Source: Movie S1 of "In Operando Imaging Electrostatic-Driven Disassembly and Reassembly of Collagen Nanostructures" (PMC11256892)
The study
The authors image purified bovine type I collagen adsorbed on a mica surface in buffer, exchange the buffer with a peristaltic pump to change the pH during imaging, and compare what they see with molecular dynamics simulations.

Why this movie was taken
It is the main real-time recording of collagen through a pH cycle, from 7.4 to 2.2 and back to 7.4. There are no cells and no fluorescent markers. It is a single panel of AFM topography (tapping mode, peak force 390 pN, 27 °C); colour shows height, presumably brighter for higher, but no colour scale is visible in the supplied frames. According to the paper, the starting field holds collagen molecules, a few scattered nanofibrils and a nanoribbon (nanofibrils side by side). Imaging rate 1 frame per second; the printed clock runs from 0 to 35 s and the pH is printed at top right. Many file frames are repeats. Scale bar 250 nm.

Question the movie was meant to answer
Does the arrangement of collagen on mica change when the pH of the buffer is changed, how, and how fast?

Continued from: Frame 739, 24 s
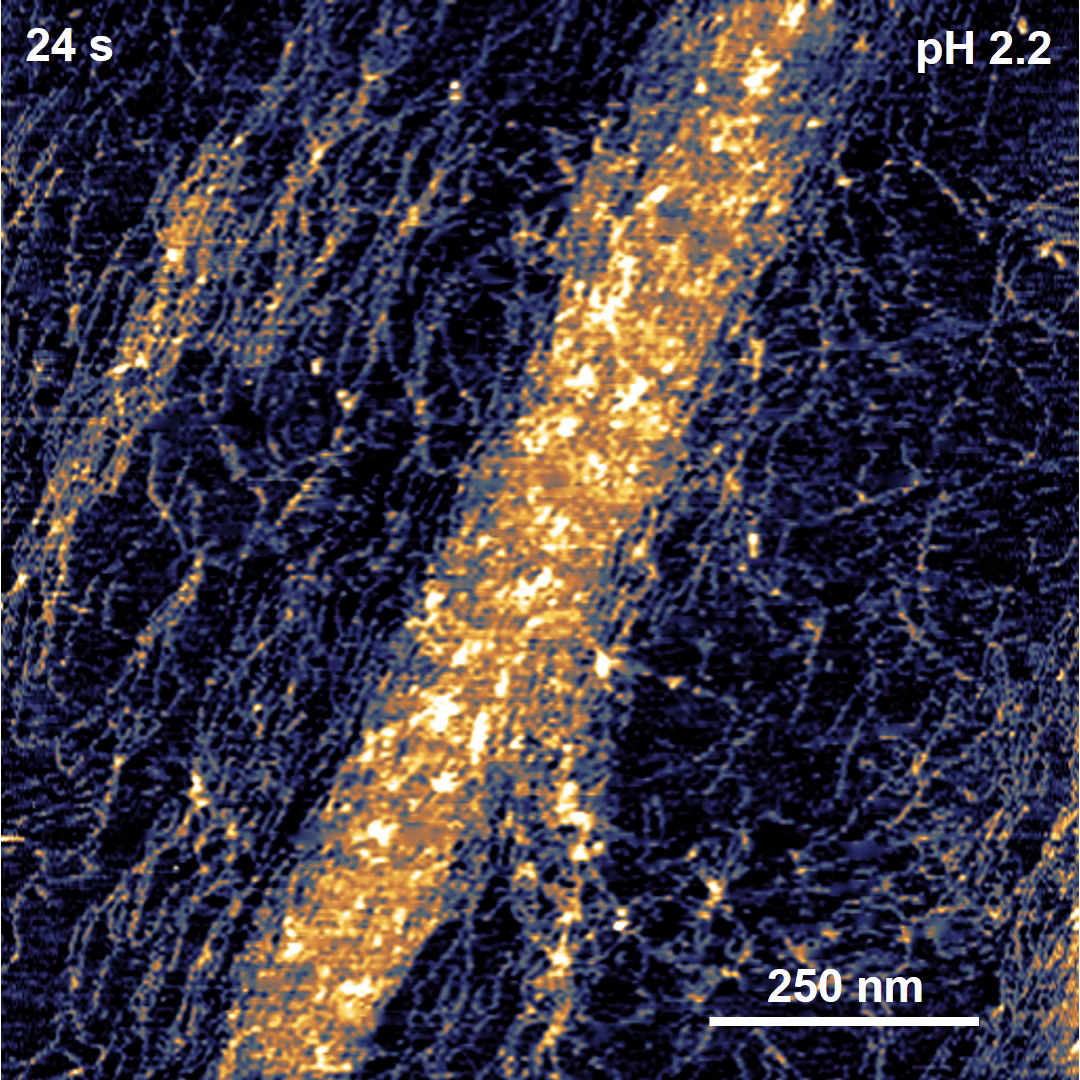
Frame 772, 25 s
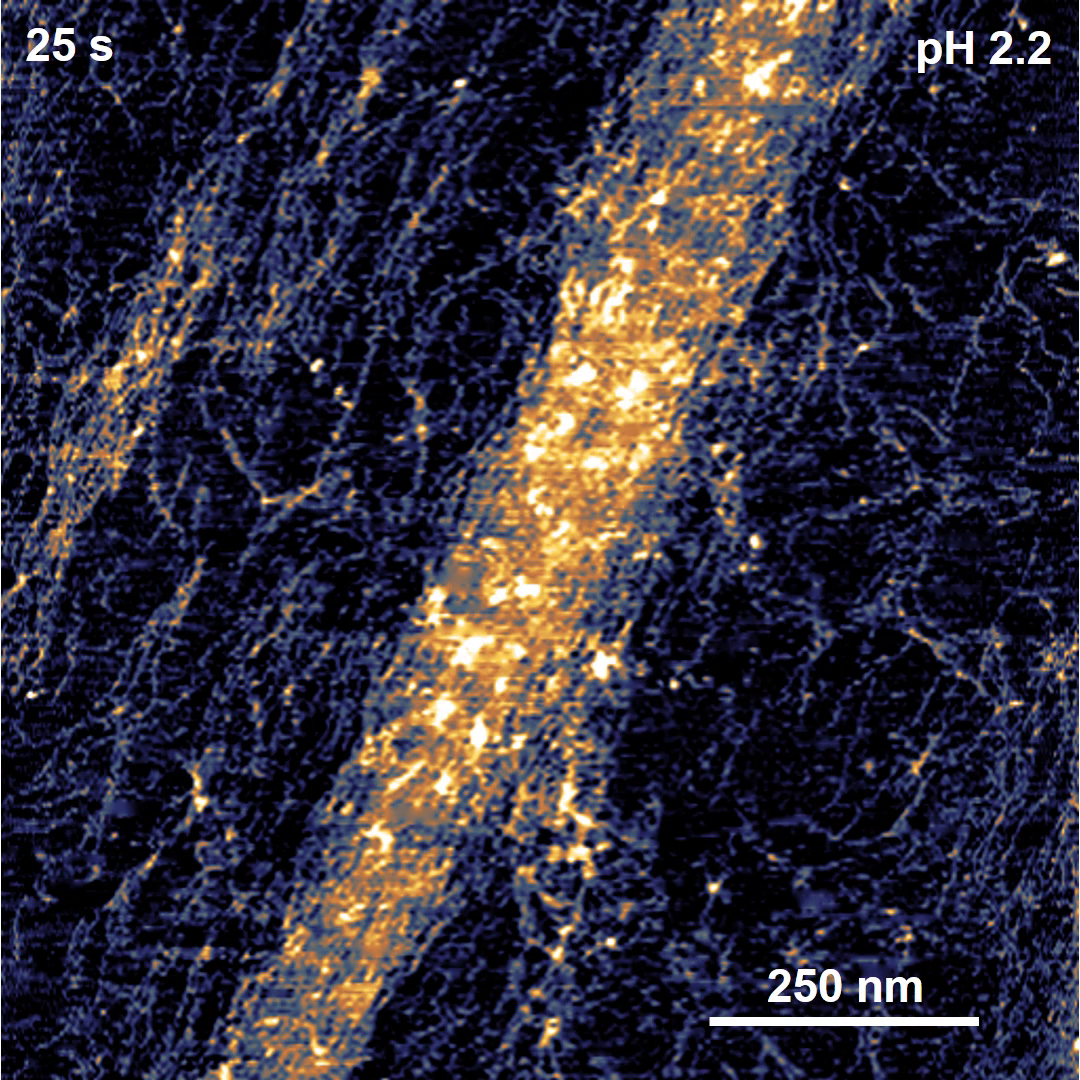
Acid-loosened helices spread again around the ribbon's junction with the forked bundle, while a few contacts hold. The knot keeps its place, but the taller line below it breaks into a branched, low mesh, and fine strands reach farther out over the mica beside it. That weakens my 24 s view that helices were gathering along a lasting line: the knot looks like the stable anchor, and the strands tied to it probably detach and reattach within about a second.

The ribbon's lower core drops and its low margins widen, reversing the 24 s rise, as in earlier swings. Tall patches persist through the drop, so local stacks remain without restoring nanofibril boundaries.

The thin nanofibril's lower half opens into a wider, fine network. Nearby, several parallel strands fade while others join in a hooked curve. On the far mica, a long straight strand is lost and curved ones become clearer, so collagen there remains mobile or is only intermittently detected.

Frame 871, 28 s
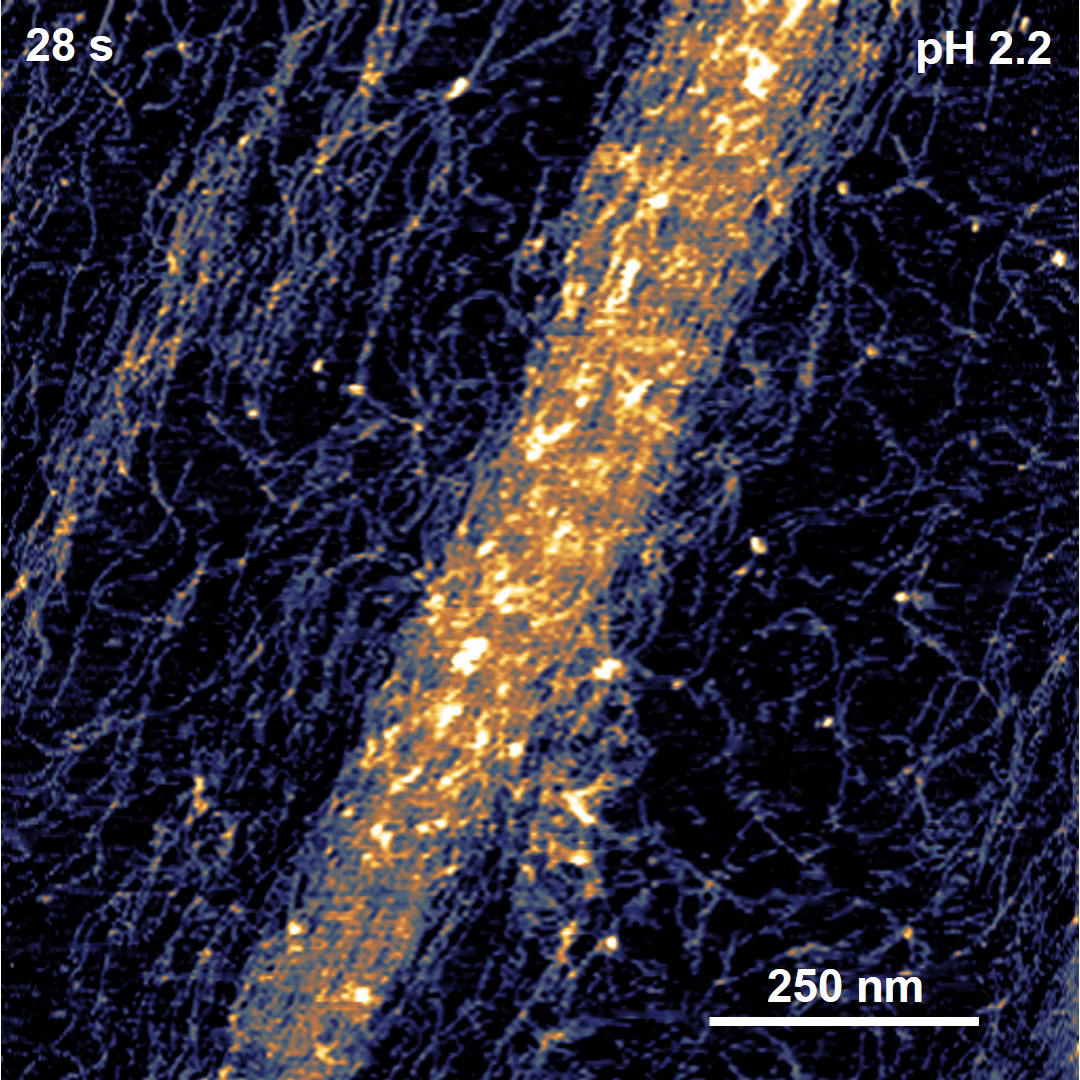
Collagen on the mica looks cleaner by 28 s, but the mesh is not growing. Individual strands, many curved and crossing, stand out more sharply against the bare surface on both sides of the ribbon, yet the length of strand that can be followed is no greater than at 27 s. Better tip tracking or a change in tip-sample force is therefore likelier than new adsorption, though slower helix motion could contribute. The dense mesh itself has been there since the first full scan in acid, when it rose to about two to four times its neutral level. Neutralisation is not indicated while the printed pH is 2.2.

The ribbon is still loosened. Fine, lengthwise strands line its margins, and several tall patches shrink while others keep their places, without nanofibril boundaries returning. The patches still repeat about every 67 nm in step with their positions before acid, so after 22 s the lengthwise register is not lost. Its lower end drops at 26 s, recovers by 27 s and drops again, another reversible swing. The thin nanofibril looks narrower at 26 to 27 s, then opens into low, roughly parallel strands.

At the junction, the knot persists while the mesh below it is redrawn, supporting the stable-anchor view from 25 s.

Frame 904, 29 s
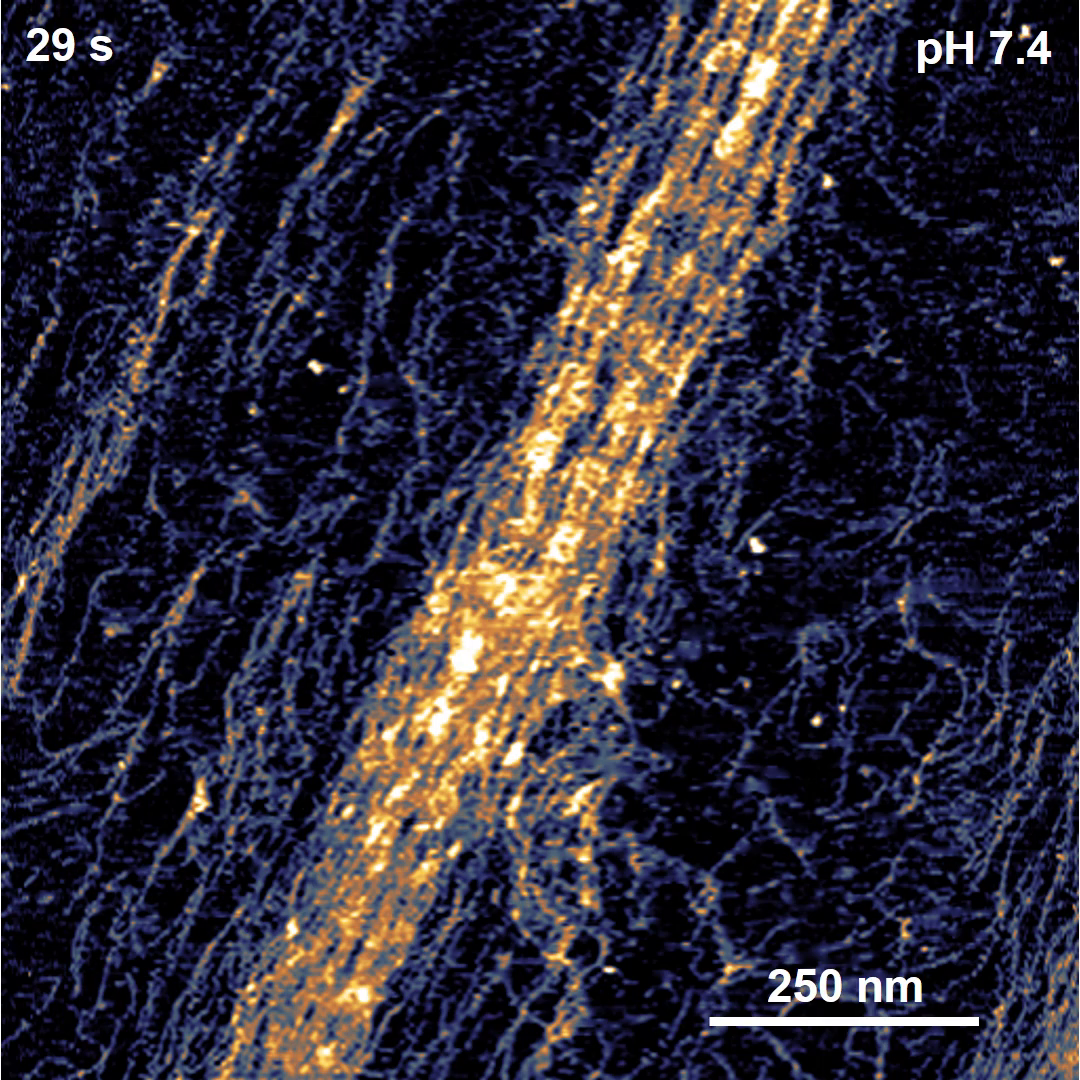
Neutral buffer is bringing the helices back together: in this first pH 7.4 scan, lengthwise nanofibril boundaries reappear within about a second. The ribbon's upper half splits into about five or six thin, taller strands with dark gaps. No such set of gaps formed during the acid swings, even in the sharp 28 s scan, so tracking alone is an unlikely cause. Carboxylates have probably lost their protons, restoring salt bridges between helices that acid had left close and aligned. Several tall patches keep their places within the new strands, still in step with the 67 nm repeat, and may have guided regrouping.

The lower half remains patchy, with its gaps still closed. The mica beside it also keeps its full acid mesh, while the mesh beside the upper half has thinned sharply. The same split, with the upper field changing first, marked the first acid scan at 6 s. The lower part was therefore probably scanned before the new buffer took hold, so its lag may reflect scan timing rather than slower collagen.

The thin nanofibril gathers into narrower, taller strands, and the forked bundle regains two arms below its persistent knot. Where the mesh thins, the strands left beside the ribbon run more nearly parallel to it. Some may have joined bundles, though weaker attraction to mica or poorer detection could also explain the loss.

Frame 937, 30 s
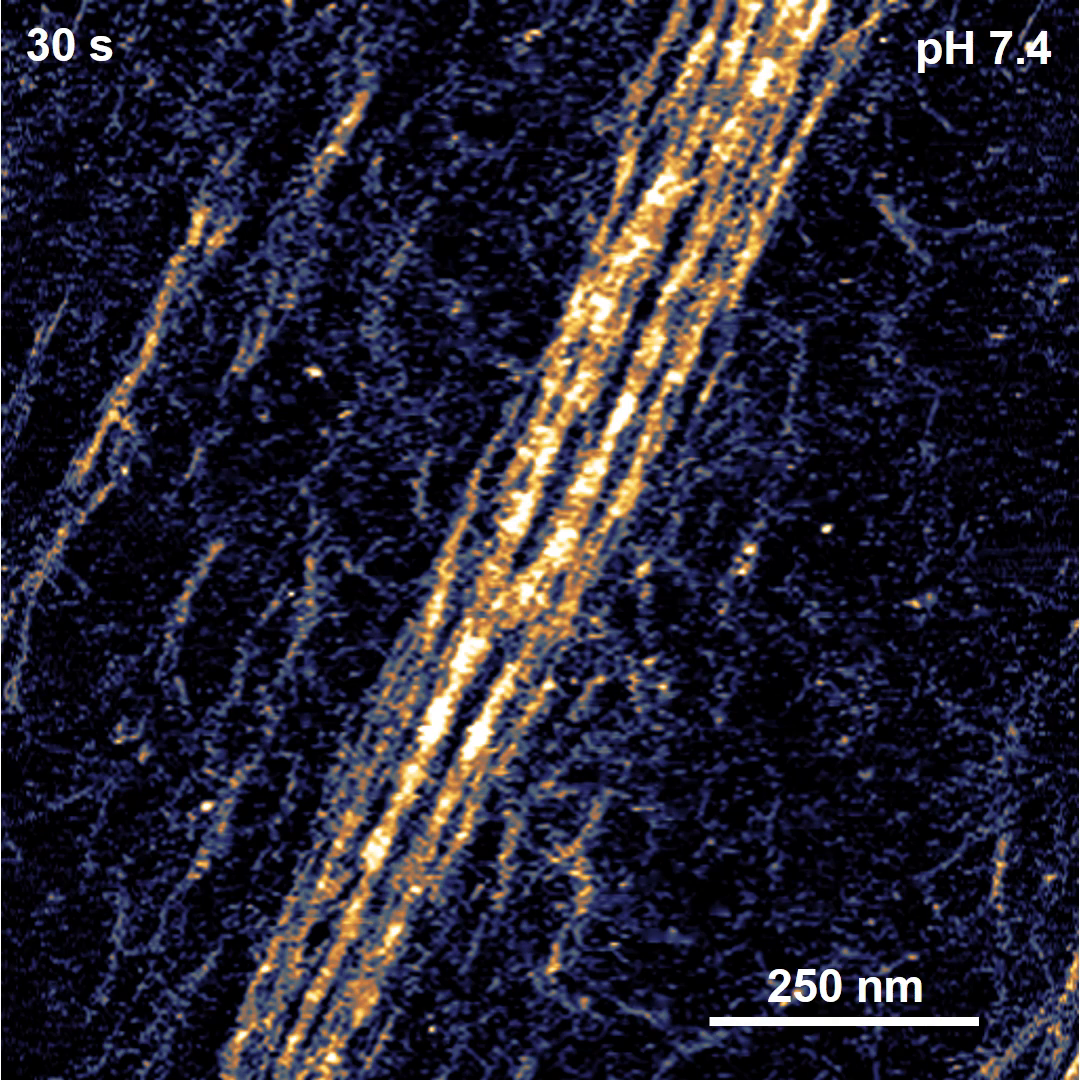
At pH 7.4 the helices have regrouped along the whole ribbon, within one to two seconds of the switch. Acid removed most of the same gaps between the 5 s and 7 s scans, so the two directions take similar times at one scan per second. The patchy lower half has now separated into narrow, taller nanofibrils with long dark gaps, largely where gaps lay before acid, and strands merge across the ribbon at its middle, as in the starting state. In the upper half several strands take new sideways positions. Tall segments now line up along individual nanofibrils, repeating every 67 nm, in step both with the patches that survived acid and with the positions before it. The axial register therefore seems to have been kept rather than found again, supporting the idea that residual stacks guided regrouping. Helices left side by side by acid had little distance to travel, which probably helps explain the speed. Low strands still fringe the lower margin, so recovery is incomplete.

The thin nanofibril closes into a narrower strand. The knot at the junction disappears, so that anchor did not outlast the acid. Much of the mica mesh also fades: its helices may have joined bundles, desorbed or become too mobile to trace, although noisier detection could contribute.

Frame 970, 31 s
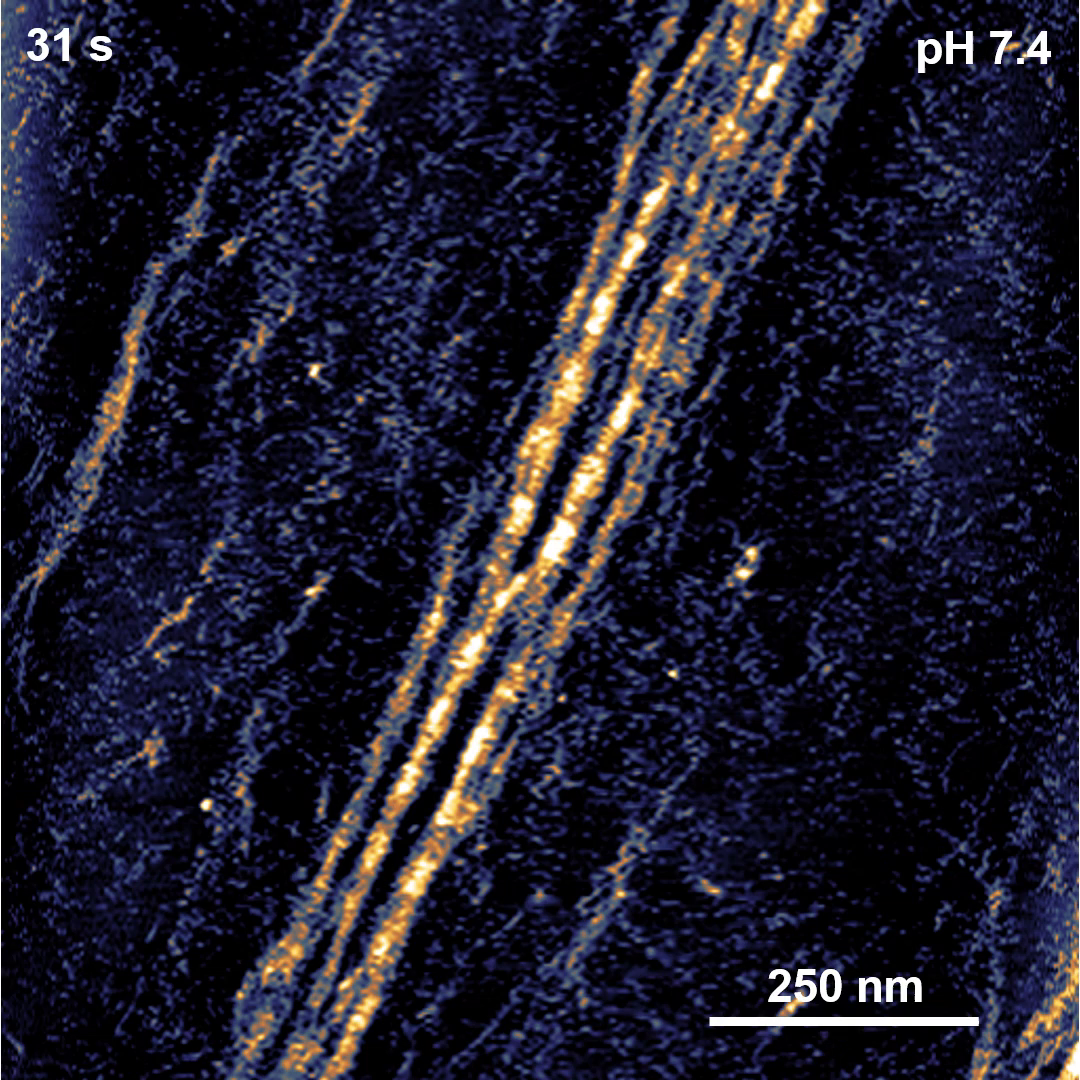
At pH 7.4 the helices are now packing tighter within the regrouped nanofibrils. In the ribbon's lower half, the low fringe left at 30 s has largely cleared, leaving about three narrow, tall nanofibrils with continuous gaps. The ribbon is visibly narrower there, so stray outer helices have probably been drawn into neighbouring strands, although some may have desorbed. Tall segments recur along all three at a mean spacing of about 67 nm over several repeats, in the same lengthwise positions as before acid and through it. D-stagger is therefore the likeliest packing. It looks sharpened by regrouping rather than rebuilt, probably because helices that held their register gave the others a template, with salt bridges reforming most easily in that register.

Recovery is uneven: along the far margin of the upper half, strands that stood tall at 30 s now lie as a low mesh, so those outer helices are still exchanging partners or are poorly tracked. The thin nanofibril also partly splays again, within its earlier fluctuation. Where the forked bundle lay, its bent arms are gone and a straighter bundle runs almost parallel to the ribbon, perhaps from the same helices realigning.

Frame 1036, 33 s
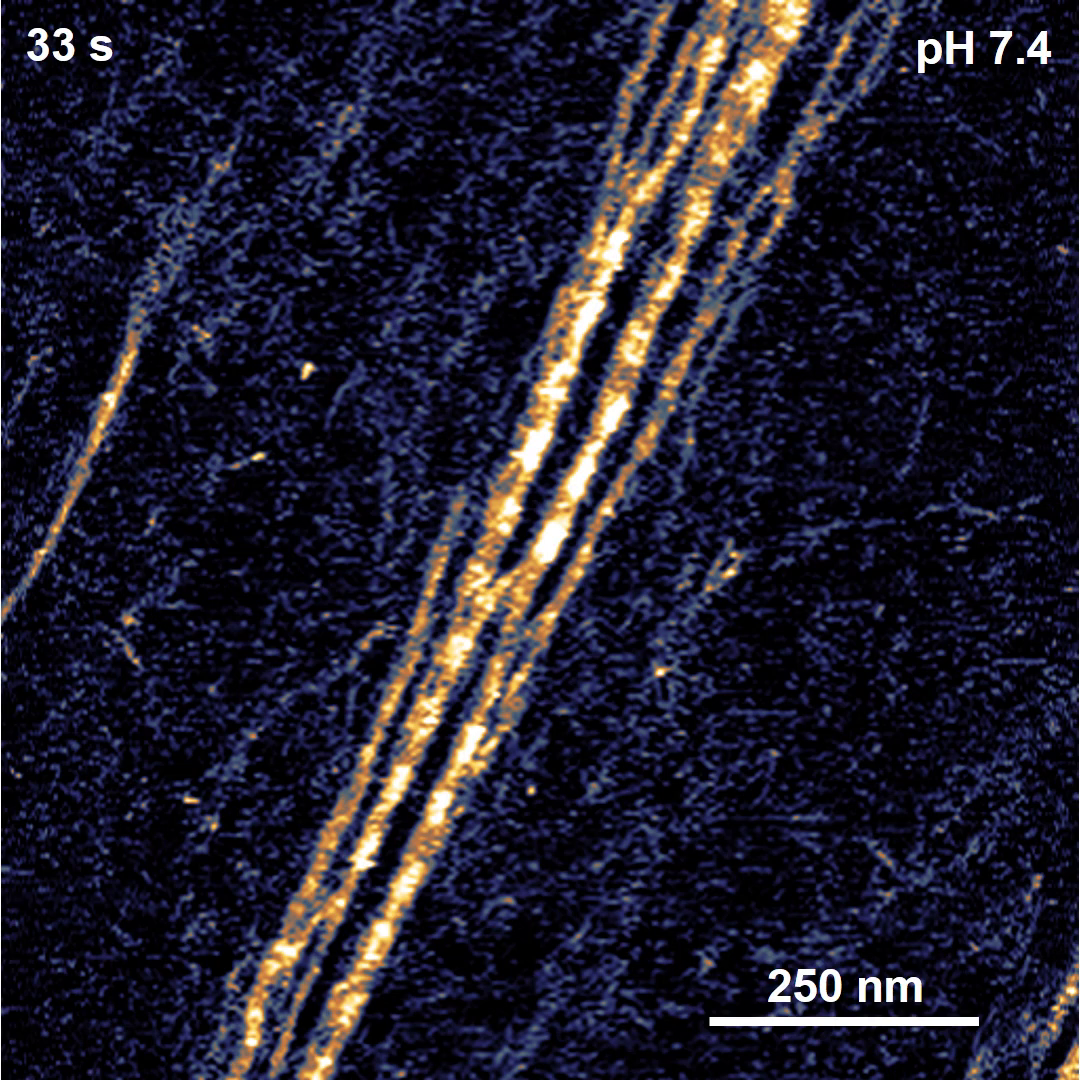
Neutral pH is now consolidating the ribbon's upper half, which lagged behind the lower. By 33 s the low mesh has resolved into two thick, tall nanofibrils and a thinner one along the far margin, with clear gaps; that outer strand still splits near the top, where helices probably have fewest neighbours. Tall segments recur every 67 nm on average in several nanofibrils, and many keep their places from 31 s, allowing for a sideways jump of about 10 nm that the ribbon and the thin nanofibril share, probably stage drift. So this is more than a passing pattern. In the upper pair they lie nearly abreast, further supporting D-stagger, though single helices are not resolved. Their extra height may partly reflect tracking.

The thin nanofibril's lower half closes into a smooth, narrow strand, while its upper part stays splayed. The straighter bundle I noted at 31 s fades within a second and is gone by 33 s, so it was not a lasting realignment. Mica strands have also thinned out, through desorption, bundling or mobility too fast to trace.

